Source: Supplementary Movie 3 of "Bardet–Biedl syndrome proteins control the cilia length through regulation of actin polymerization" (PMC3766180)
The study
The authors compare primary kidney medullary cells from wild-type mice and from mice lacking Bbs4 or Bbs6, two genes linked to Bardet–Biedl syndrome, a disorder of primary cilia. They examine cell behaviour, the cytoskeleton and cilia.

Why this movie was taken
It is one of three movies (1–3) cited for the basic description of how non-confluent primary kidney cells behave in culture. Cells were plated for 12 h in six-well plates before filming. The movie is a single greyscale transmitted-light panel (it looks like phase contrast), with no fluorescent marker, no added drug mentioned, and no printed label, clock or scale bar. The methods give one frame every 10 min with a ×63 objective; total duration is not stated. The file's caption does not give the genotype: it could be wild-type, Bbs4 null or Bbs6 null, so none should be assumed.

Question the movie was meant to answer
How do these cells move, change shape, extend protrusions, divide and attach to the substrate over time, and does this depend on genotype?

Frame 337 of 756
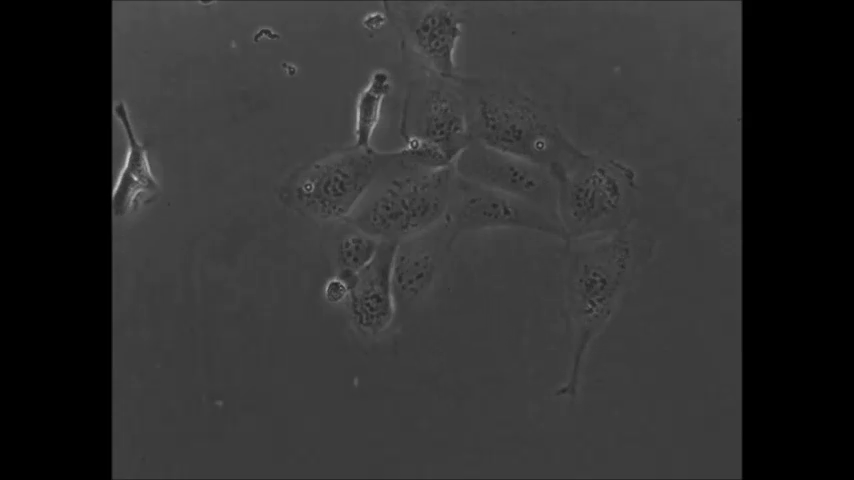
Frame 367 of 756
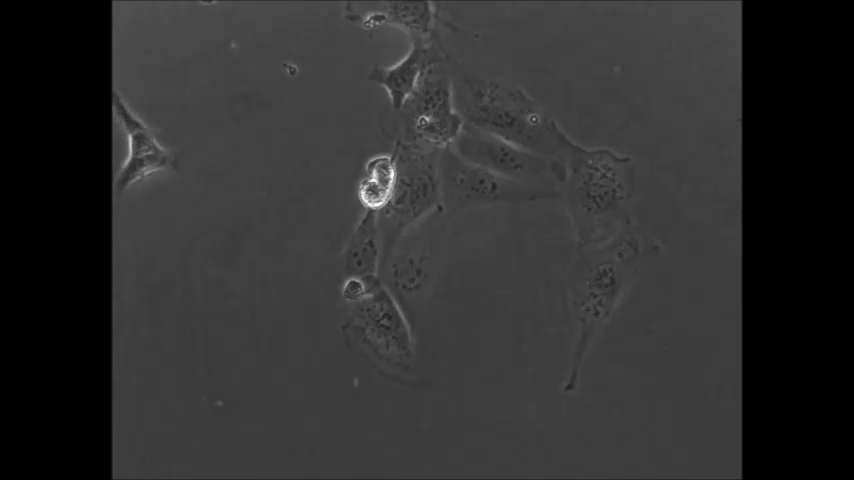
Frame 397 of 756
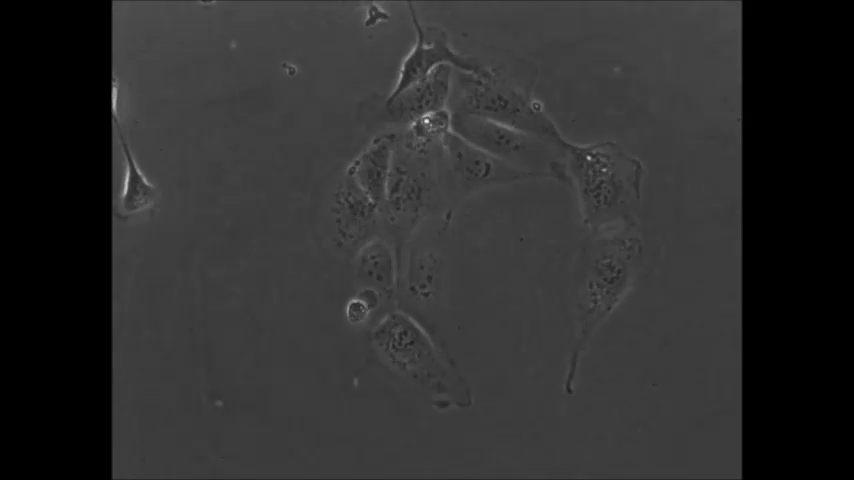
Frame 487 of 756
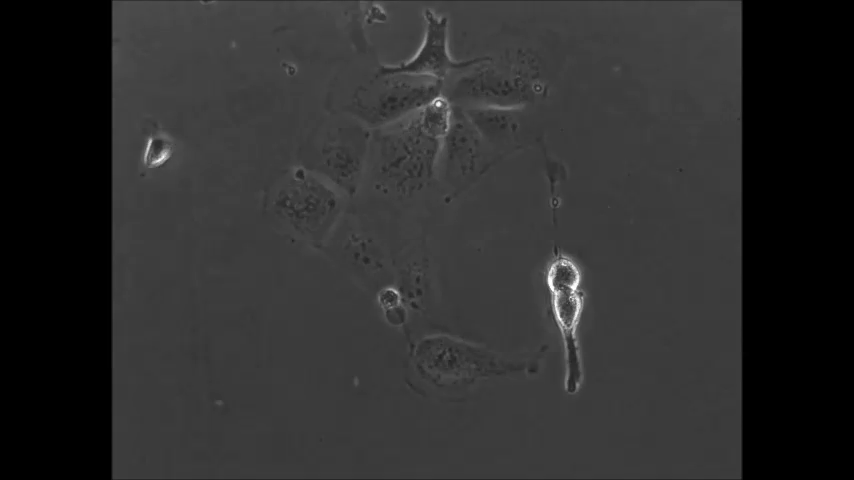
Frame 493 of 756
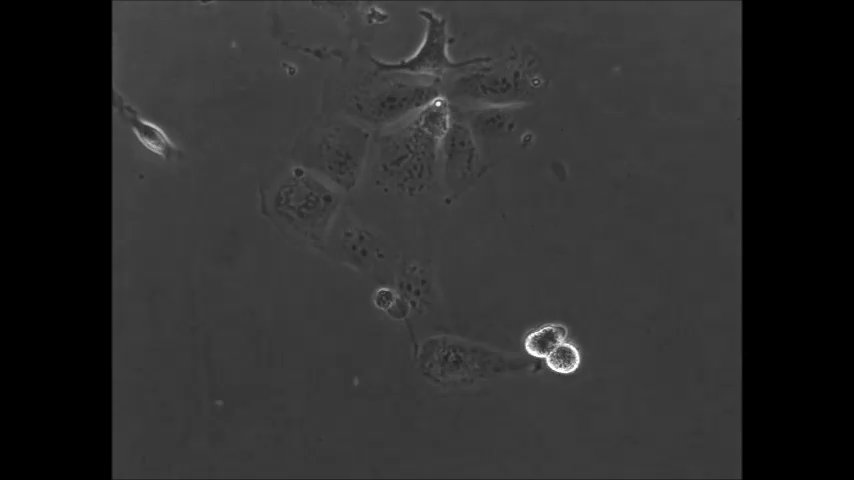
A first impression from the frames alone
A process grows back to the same substrate spot after the cells lost their anchor and rounded up. Seen: a long tail foot stays fixed on open substrate from about frame 322 to 487. Within one picture (487 to 493) the tail is lost and both cells become balls well short of it. A process reappears around 515-523, and by about 536 its tip lies within a few display pixels of the old foot. It stays there until the end, while the cluster moves, divides and rearranges. The notes recorded this process as having an unclear owner and did not link it to the old anchor. Established: rounding cells can leave thin retraction fibres and adhesive deposits that guide respreading. Inference: the site was remembered through a sub-resolution fibre or a footprint of matrix or membrane. This suggests positional memory through apparently complete loss of grip, possibly passed to one daughter.

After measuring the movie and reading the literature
Cell arm ends near an old anchor point
In one event, after two kidney cells balled up and let go of the dish, a thin arm came to end roughly 2 to 4 micrometres from their old anchor point, but it wandered there sideways, may belong to a neighbouring cell already reaching that way, and does not show that the cells remembered the spot.

What is untested comes first: the owner of the process could not be settled and no marker shows a fibre or footprint. Among four round-ups in this movie with an outer foot or edge on open substrate, one was followed by a lasting return. In movie 2 one lost process was not replaced at its old tip; movie 1 offered no test.

Two joined cells hold a tail whose foot is real and long-lived: over nine pictures from 313 to 487 it averages (571, 386), with s.d. 2 px in x and 4 px in y, against drift of about a pixel. The file holds one real picture per six frames. At 493 both cells are balls, 17 px from the foot, retreating to 41 px by 511.

A process later ends close to that foot: from 541 to 727 its tip is 8-14 px from the last foot position, roughly 2-4 µm. The coincidence is confirmed, but two details are not. The process did not grow straight back: at 511 its tip is 30 px off, and it wanders to 16, 26, 19 and 12 px before settling. Nor does it stay: its dark tip withdraws at 607-631, reappears at 637, and by 751 lies 20 px away.

The neighbour below left was already extending toward the foot, reaching (550, 340) at 475 before drawing back slightly. It touches the balls at 493. Its extended axis meets one of two spikes on their far side, but misses the other and the 511 tip by 9-11 px. Until 559 the process runs back to that neighbour's corner; by 577-589 its end joins a respread cell. The evidence on ownership is mixed.

An unseen fibre or footprint remains possible. No dip lies between foot and balls in a test that does show the tail at 481, though halo and compression could hide a thread. Chance agreement in direction is about 6-11%, unimpressive for one event chosen afterwards. A faint fixed mark lies 15-25 px away.

Fig. 1A labels what looks like this field wild type and ends before the event; the text and supplement do not discuss it. If the memory reading were right, its mechanism is known: daughters respread along retraction fibres into the mother's footprint, interphase rounding leaves such fibres, and migrating cells follow their own footprints. I judge this a genuine coincidence of position in one event, most likely ordinary, with memory unproven.

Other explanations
1. Retraction fibre or adhesive footprint guiding return, about 32%. FOR: close overlap of tips; the site was reoccupied after the withdrawal at 607-631, with a faint trace left; the mechanism is established. AGAINST: the first approach is not along a foot-to-body line. A line profile between foot and balls at 493-511 shows no narrow dip, whereas the same test shows the tail at 481 (-10 grey levels against +6 to +8 beside it) and a faint trace at 619 (about -1 against +2 to +5); at 631 it shows no dark dip although a faint outline is visible by eye. Halo and compression could hide a thin fibre. 3 of 4 round-ups did not return.
2. A substrate feature attracts any cell, about 10%. A faint dark mark with a bright neighbour sits near (598, 380) and (588, 378) from the early frames, 15-25 px from both tips. The foot site itself shows no lasting feature before about frame 240; one brief signal there at 163 was not explained.
3. Registration, drift or duplicated-frame artefact, below 3%.
4. Bbs mutation effect: unlikely; Fig. 1A labels what looks like this field 'Wt'.

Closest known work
Nearest: PMC7614879 (opened, passages). It states that retraction fibres give mitotic cells a memory of interphase shape, and that daughters respread along them to reoccupy the mother's footprint. Same: return to a former adhesion area after rounding. Differs: mitotic cells, visible fibres, quantified. Left as new: only a possible single return after a joint, apparently non-mitotic detachment, with uncertain owner.
PMC10165398 (opened, passages): interphase cells rounding after adhesion loss also leave retraction fibres; tips slip under Accutase but stay in place in mitosis. Same: non-mitotic rounding. Differs: enzyme-induced; no return of a process to one site in the passages read.
PMC8257581 (opened, passages): migrating cells leave long-lived footprints that attract cells to visited areas. Same: substrate memory. Differs: migration on patterned or conditioned surfaces.
PMC10431708 (search abstract only): fibroblasts deposit adhesive membrane tracks described as a spatial memory.

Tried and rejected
Drift: rejected. Spliced or repeated frames: only 6-fold duplication. Residual fibre at 493-511: none found, with the tail at 481 as positive control, limited by halo and compression. Pre-existing feature at the exact foot: no lasting one before about frame 240; a fixed mark 15-25 px away kept as a rival. Kymograph for ownership: inconclusive. Neighbour-axis extrapolation: one spike fits, one spike and the 511 tip miss by 9-11 px, so mixed.
Other round-ups: the bipolar cell that rounded at 235-241 re-extended upward, its tip 18 px from its nearer old foot at 253, then 30 to 72 px away by 259-337, so a brief early nearness but no lasting return. Daughters of the division at 97-133 did not refill the mother's left footprint. The lower cell that rounded at 529-547 on a long thread lost it at about 553 and did not return by 607. Two more round-ups (127-169; 523-565) respread roughly in place but had no isolated foot, so were not counted. Searches for regrowth to the same site gave no matching report.

